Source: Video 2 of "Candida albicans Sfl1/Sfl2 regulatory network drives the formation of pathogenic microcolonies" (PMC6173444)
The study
The authors grow the fungal pathogen Candida albicans in a chamber under continuous liquid flow and compare wild-type cells with strains lacking candidate transcriptional regulators, to learn which genes matter for growth on surfaces as microcolonies (a form of biofilm).

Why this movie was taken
It is one of a set of flow-chamber movies, one per strain. This strain is a homozygous deletion of EFG1, which encodes a transcriptional regulator. Cells are on a plastic slide in YPD medium at 37°C, with a shear force of 0.8 dynes/cm². For the first 2 h, medium seeded with 1 × 10⁶ cells/ml circulates (attachment phase, an image every 2 min); after that the medium is cell-free (growth phase, an image every 15 min). Imaging is transmitted-light darkfield: objects look bright on black, and there is no fluorescent marker. Single panel. Flow runs from right to left. The red clock gives hours; the usable frames run from 7.25 h to 21.75 h, all in the growth phase. Red scale bar 100 µm.

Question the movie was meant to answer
How do cells lacking EFG1 behave on the surface under flow over time, in number, shape and position?

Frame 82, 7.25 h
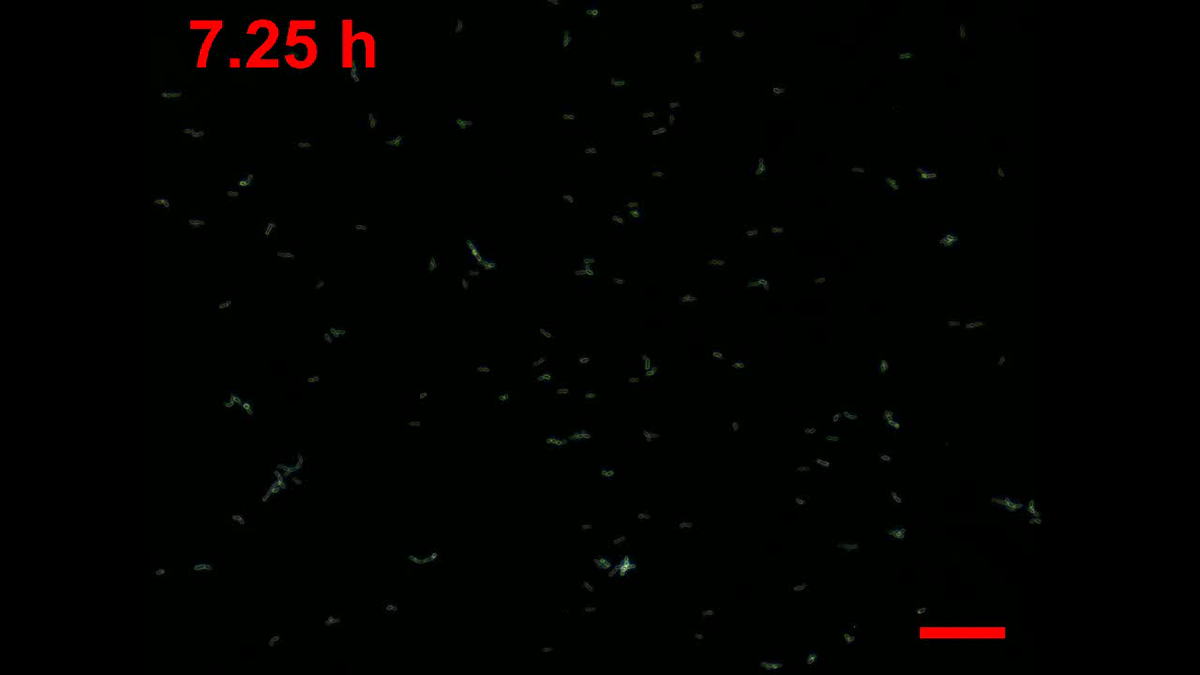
Candida albicans normally colonises a surface by sticking to it with cell-wall adhesins, then budding and, at 37°C, extending hyphae whose tangled walls hold a microcolony together. Efg1, classically placed downstream of cAMP-PKA signalling although recent work disputes that link [PMC12691644], regulates adhesin genes including most of the ALS family, EAP1 and HWP1 [PMC6707306]. Deleting it tests whether cells can still hold on, filament and keep their daughters while medium both feeds them and drags on them.

The mutant has just lost almost everything it built. At 7.00 h branching colonies of elongated cells covered about 36% of the plastic; 15 minutes later about 2% is covered, by roughly 110 units, mostly single cells or mother-bud pairs, with a few branched chains and small clumps. About 70% of them lie where a colony stood, against about 55% expected by chance, so some are probably remnants and others displaced or re-caught cells. I see no clear long hyphae among them, although a few filaments about 100 µm long had been growing among the colonies.

Cells without Efg1 therefore attached, divided and kept daughters for hours. What gave way was the hold of a mature layer, nearly all at once, either because adhesion had weakened with age, because a flow disturbance struck, or both. Wild-type early biofilms in rich medium can also lift off silicone rubber abruptly [PMC2647545], so the event alone does not point to Efg1.

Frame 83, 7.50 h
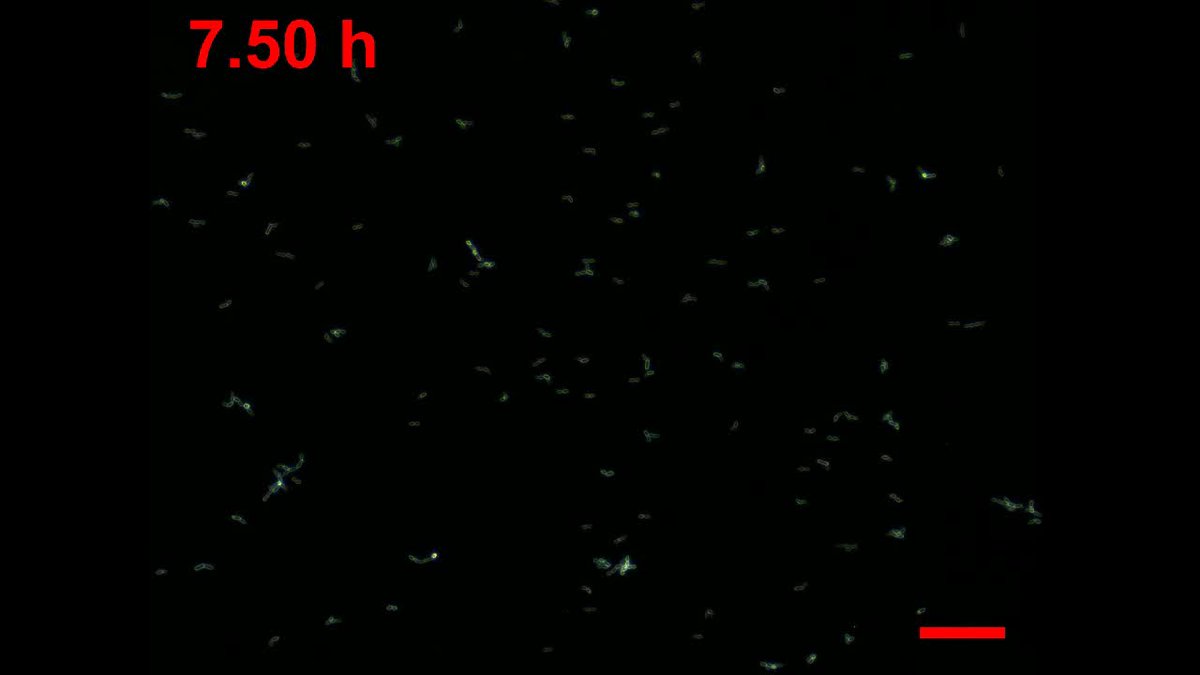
Most of the mutant cells left after the mass loss keep their grip over these 15 minutes, but a few let go completely, so adhesion is now failing at individual sites rather than across the whole surface. The clearest loss is a pair of neighbouring chains, each a few cells long and lined up along the flow, which both vanish and leave bare plastic. A two-cell unit farther downstream and a few other small units also go. Founder and daughters left together, so in these cases the wall contact with the plastic failed, not the junction between mother and daughter.

Each added bud increases drag, probably without adding much new wall contact, and weak adhesin expression without Efg1 would make that worse. The upstream chain might also have knocked its neighbour loose; the interval is too long to tell.

Survivors hold nearly the same sites, and some appear to enlarge buds, including one pair now showing a side projection. Newly bright end cells may be tilting off the plastic, though focus could do this too.

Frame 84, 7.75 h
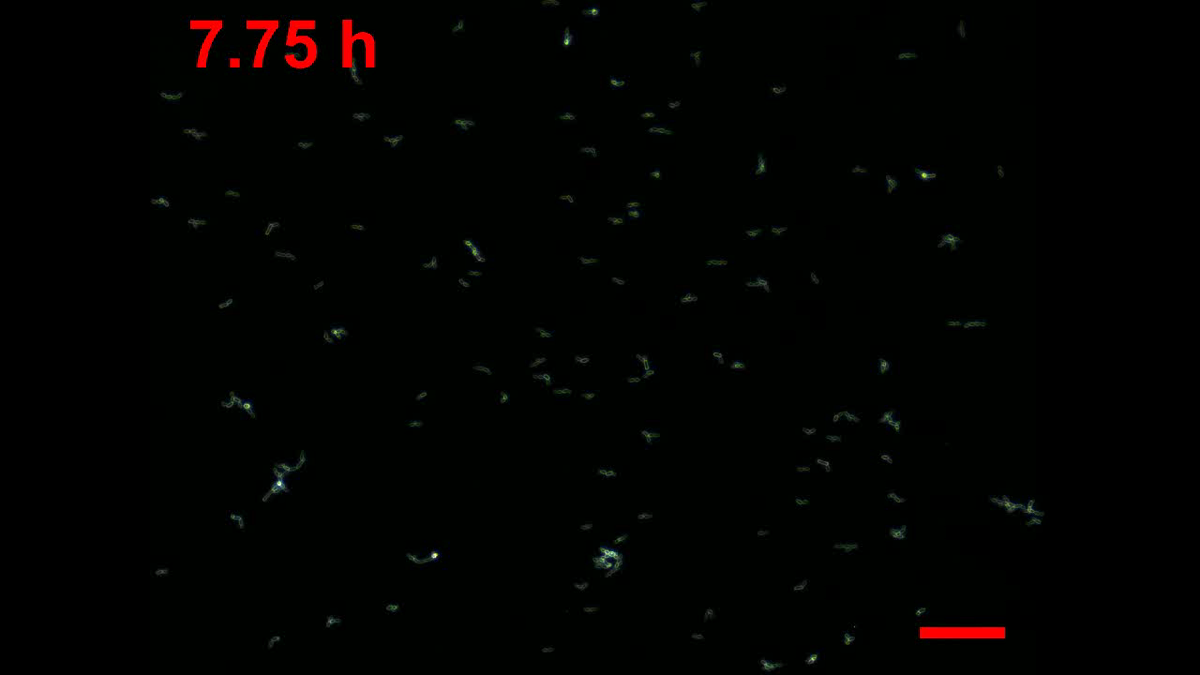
The mutant cells keep budding while flow rearranges and strips what they build. Several pairs have become three- or four-lobed as new buds swell, so the survivors of the mass loss are alive and dividing.

The clearest rearrangement joins two neighbouring clumps into one ring-like cluster. The upstream clump apparently lost its grip, shifted about 20 µm with the flow and lodged against its neighbour. Some clumps can therefore grow by collision, not only by division; cell-cell adhesion or simple entanglement could hold this one.

Elsewhere a branched group sheds its lower cells while one pair stays at its site, and a long chain loses the arm at its upstream end. This adds partial release of progeny to the whole-unit loss seen earlier, probably at weak mother-daughter junctions. Several small units also vanish entirely, and a few others shift or pivot. One faint unit appears on formerly bare plastic, perhaps a drifting cell re-attaching.

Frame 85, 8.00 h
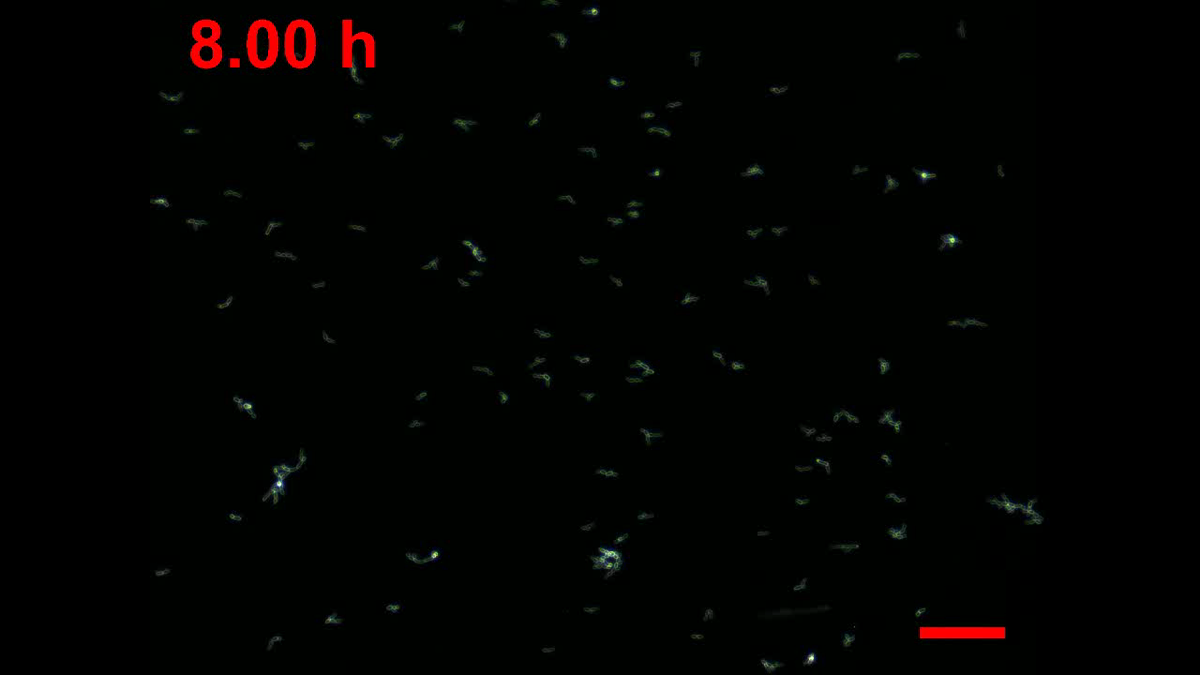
Efg1-deficient cells keep dividing while the flow removes part of what they produce, and the weak points lie both at the plastic and between cells. Several pairs have gained a third or fourth lobe in 15 minutes, so growth is brisk, yet a compact bright clump is gone while the small bent pair just downstream of it keeps its grip. Neighbouring cells are therefore held by largely independent contacts with the plastic.

Partial shedding also continues. A bent chain is reduced to a pair, another small chain loses its lower end, and a branched clump loses its downstream arm while its bright core stays. This supports breakage at mother-daughter junctions, although a larger group could also have been replaced by a different unit between frames.

Two upright groups and one arm of a V-shaped group have swung downstream, as expected if cells pivot on a small adhesive contact, and one pair slides about 12 µm. Another pair is gone while a similar unit sits about 40 µm downstream on formerly bare plastic, so it may have slid or been re-caught. A faint streak about 80 µm long, lying along the flow, is probably a detached cell or clump smeared during the exposure and still in transit.

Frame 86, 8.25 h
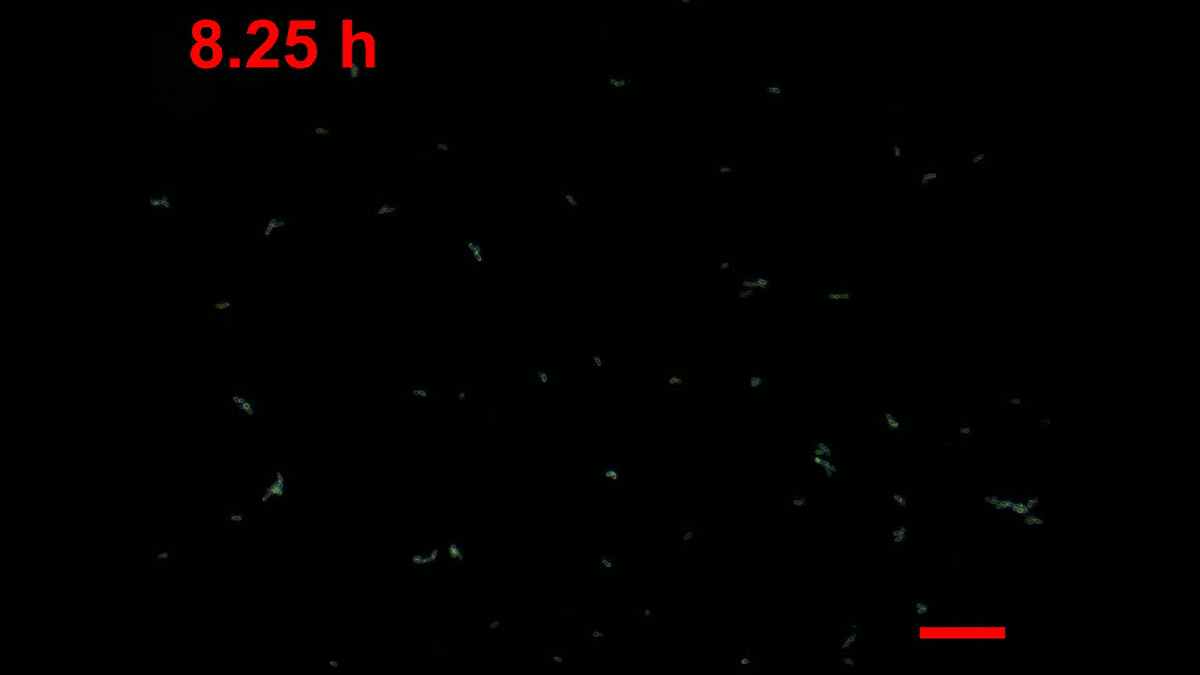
Efg1-deficient cells lose their hold across the whole surface again: attached units fall from roughly a hundred to about fifty in 15 minutes, and only about a quarter of the old sites remain occupied. The rest of the fifty are newcomers, so arrivals hide half of the loss. Gradual adhesive failure should not be this synchronous, so a brief external force, perhaps a flow pulse or passing bubble, probably stripped weakly held cells, as may have happened just before 7.25 h. One sliding clump could not easily clear so wide an area.

Size alone did not decide survival. The ring-like cluster is gone, with at most a single cell at its site, yet the large upstream chain persists and many small pairs vanished, suggesting very uneven anchorage. Several survivors are trimmed: a branched downstream group keeps its core but loses its long arm, and an upstream cluster is cut to about two cells.

About two dozen single cells, pairs and small chains now sit on formerly bare plastic, probably re-attached or displaced cells. Adhesion without Efg1 is thus weak but not absent.

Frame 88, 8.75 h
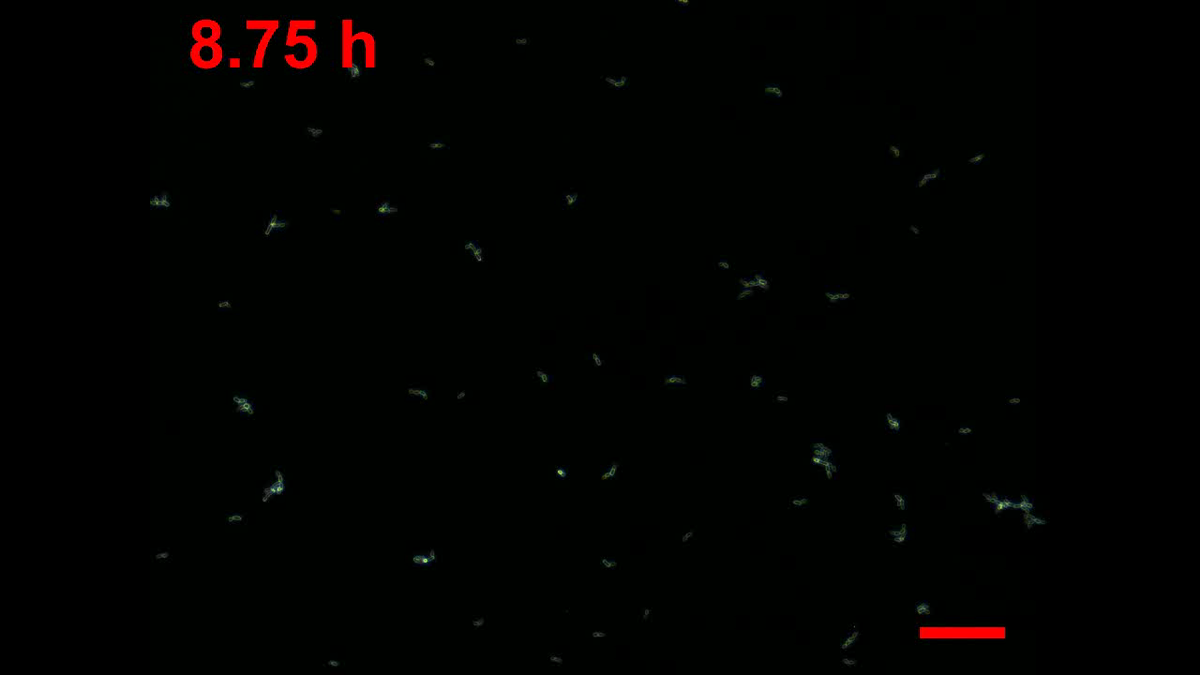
The Efg1-deficient cells hold on through this half hour and keep budding, so the losses before 7.25 and 8.25 h were separate episodes with quiet growth between and after them, not one steady collapse. Roughly fifty units persist, most at their old sites, which fits transient forces acting on unevenly anchored cells. Many pairs have lengthened or gained a third lobe, and these short, cell-by-cell additions are budding rather than hyphal extension. The large upstream chain stays anchored while its arms spread.

Turnover now runs both ways. A clump detaches completely just upstream of a bent group that stays put, and a few small units also leave. About as many single cells or pairs settle on bare plastic. Because the medium is now cell-free, and in the published form of this kind of flow system the returning medium is filtered [PMC6707306], they are probably progeny shed upstream. One bright new cell lies about 60 µm downstream of a group that changed shape, so it may be that group's daughter, though a passing cell could equally have stuck there.

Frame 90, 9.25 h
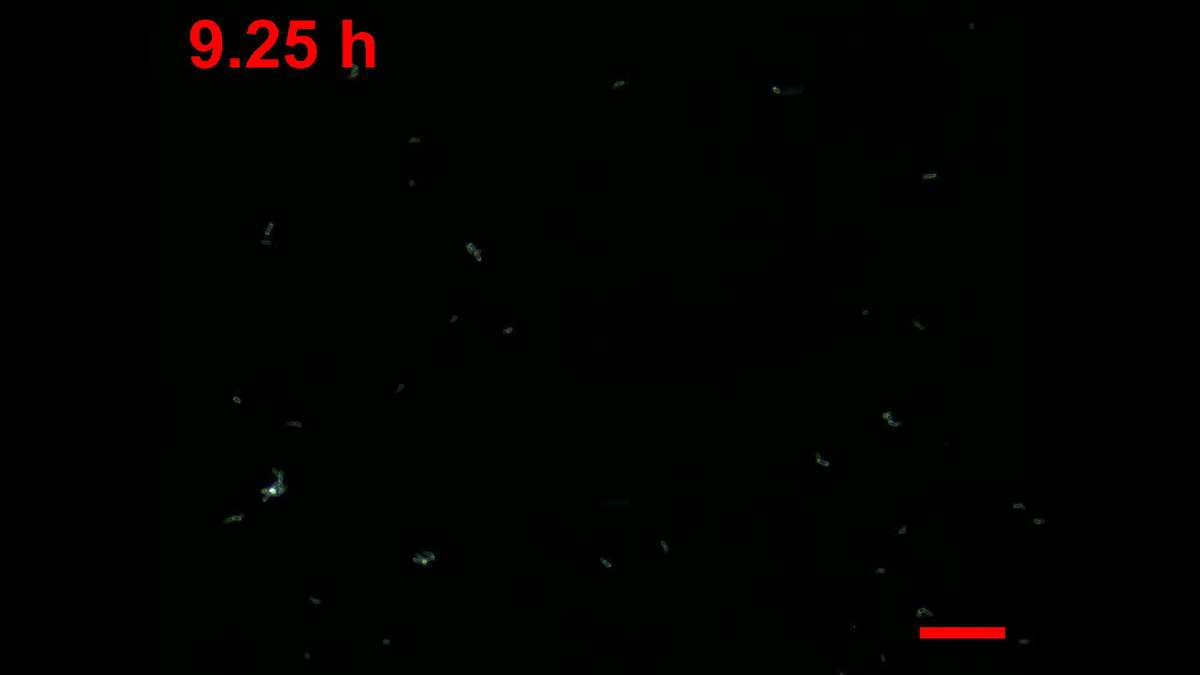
Efg1-deficient cells suffer another abrupt, surface-wide loss, about an hour after the last. They held steady until about 9.0 h, then attached units fell from roughly fifty to thirty-five by 9.25 h. Such synchrony again suggests a brief external disturbance acting on weak adhesion, though its cause is not visible.

The remnants suggest where groups break. One branched group is reduced to a single elongated cell, still in place and at the same tilt, probably the member gripping the plastic while its attached sisters tore away. Several other groups shrink to one or two cells. The large upstream chain is gone, leaving two small units near its site that could be fragments or newcomers, whereas a bright downstream clump survives nearly intact.

About half the remaining units are single cells or pairs on formerly bare plastic. Two faint streaks along the flow are probably cells in transit. Capture therefore continues, but removal keeps resetting colonies before they grow large.

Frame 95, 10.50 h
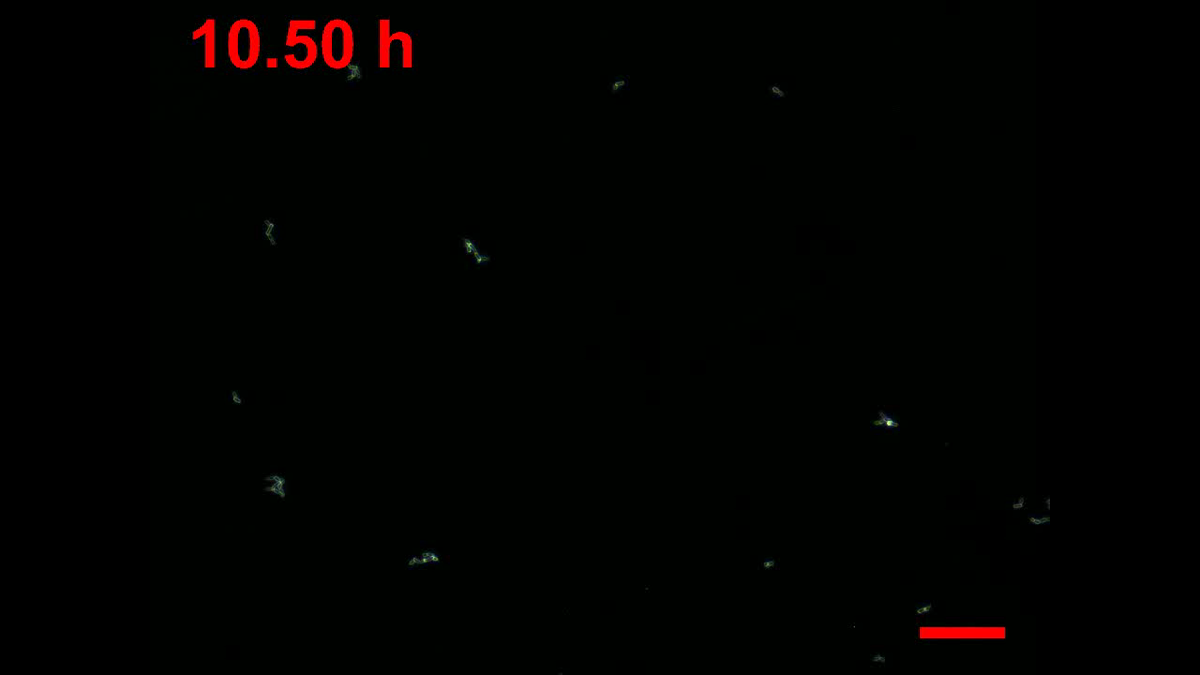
Efg1-deficient cells go through another abrupt stripping, between 9.75 and 10.00 h, when attached units fall from about thirty to fourteen; they hold steady before and after. The repeated pulses fit intermittent disturbances acting on poorly anchored cells, though build-up of drag as colonies grow may make each one more damaging.

Most of the single cells and pairs on recently bare plastic are lost, while many survivors occupy older sites, so re-attachment is probably often too weak to last. The bright downstream clump keeps its place but loses its brightest part, and the group near the field's centre-left is trimmed to a slimmer chain.

The tilted elongated cell holds through the loss as the flow-aligned cell beside it disappears, supporting its role as an anchor; it then extends daughters from both ends by 10.50 h. Survivors thus still bud, without clear hyphae, but almost no newcomers settle after 10.00 h, perhaps because few cells remain upstream to supply them.

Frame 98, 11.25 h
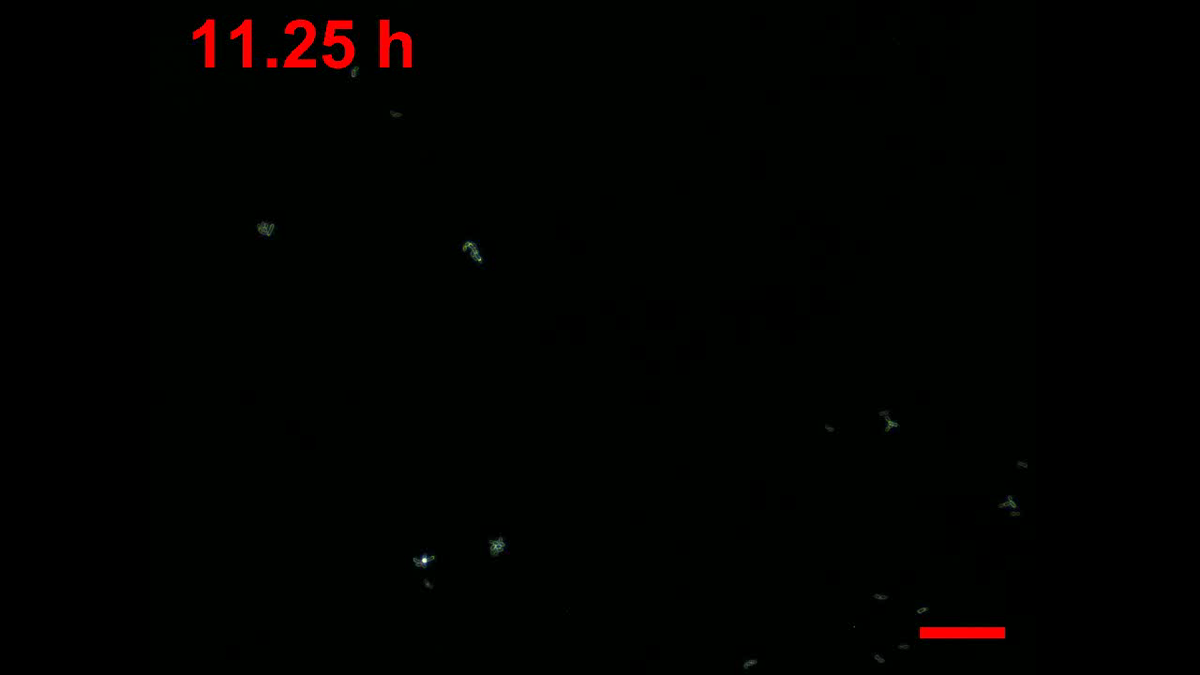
Efg1-deficient cells undergo another abrupt episode, between 10.75 and 11.00 h, but this time capture balances loss. A compact downstream group, several small units and both upper pairs detach, while about as many singles and pairs land on bare plastic. A many-celled rosette also arrives within one interval, too fast for division, so it probably settled as an intact clump shed upstream. The earlier idea that upstream supply was running out is therefore weakened: detached cells were still available.

The tilted cell gives the clearest view of anchoring. One cell of the same tilt stays at its site, while the daughters at its two ends apparently fold to its downstream side, as if flow swung them about their junctions. The group has more cells afterward, by budding, capture or both.

Before 10.75 h, a small pair swings into line with the flow, and it is gone by 11.00 h; pivoting may signal a weakening grip. From 11.00 to 11.25 h, nearly all units hold, and I still see no clear hyphae.

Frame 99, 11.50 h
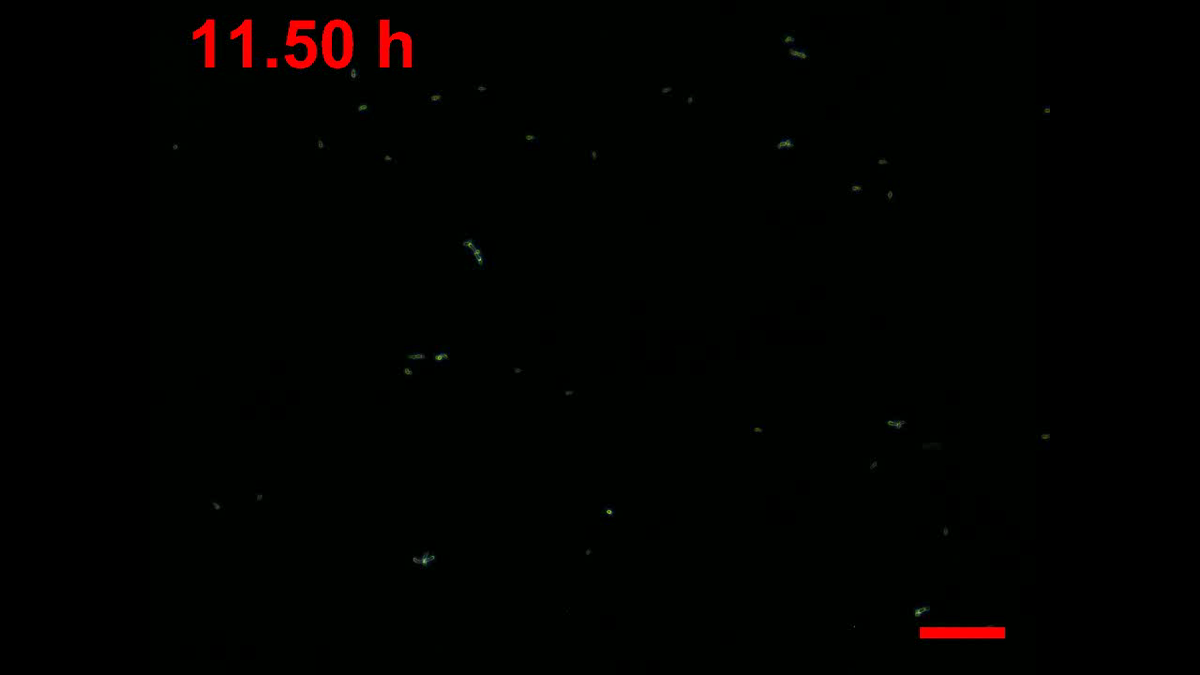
Efg1-deficient cells are stripped and replaced in one interval, and this time capture wins: attached units roughly double, from about seventeen to more than thirty. Only about five older sites persist. The newly settled rosette and most of the small upstream units are gone, and so is the tilted anchoring cell with the daughters folded against it. That cell had held its line for at least four hours, so a proven anchor can still let go, perhaps because its compact cluster of daughters raised the drag. The rosette's brief stay shows that having many cells did not secure it either.

Most newcomers are compact single cells or pairs on bare plastic, too many and too scattered to be local daughters. The same disturbance probably tore progeny loose upstream and, perhaps through a brief drop in flow, let them touch down. Some of the dimmest may be barely attached. One chain, a pair and a single cell landed close together, possibly pieces of one clump.

The remaining old groups are trimmed again. A separate tilted chain, nearer the centre, loses its downstream daughters but keeps its line, the bright lower clump downstream loses or folds a few cells, and an upstream branched group now lies along the flow.

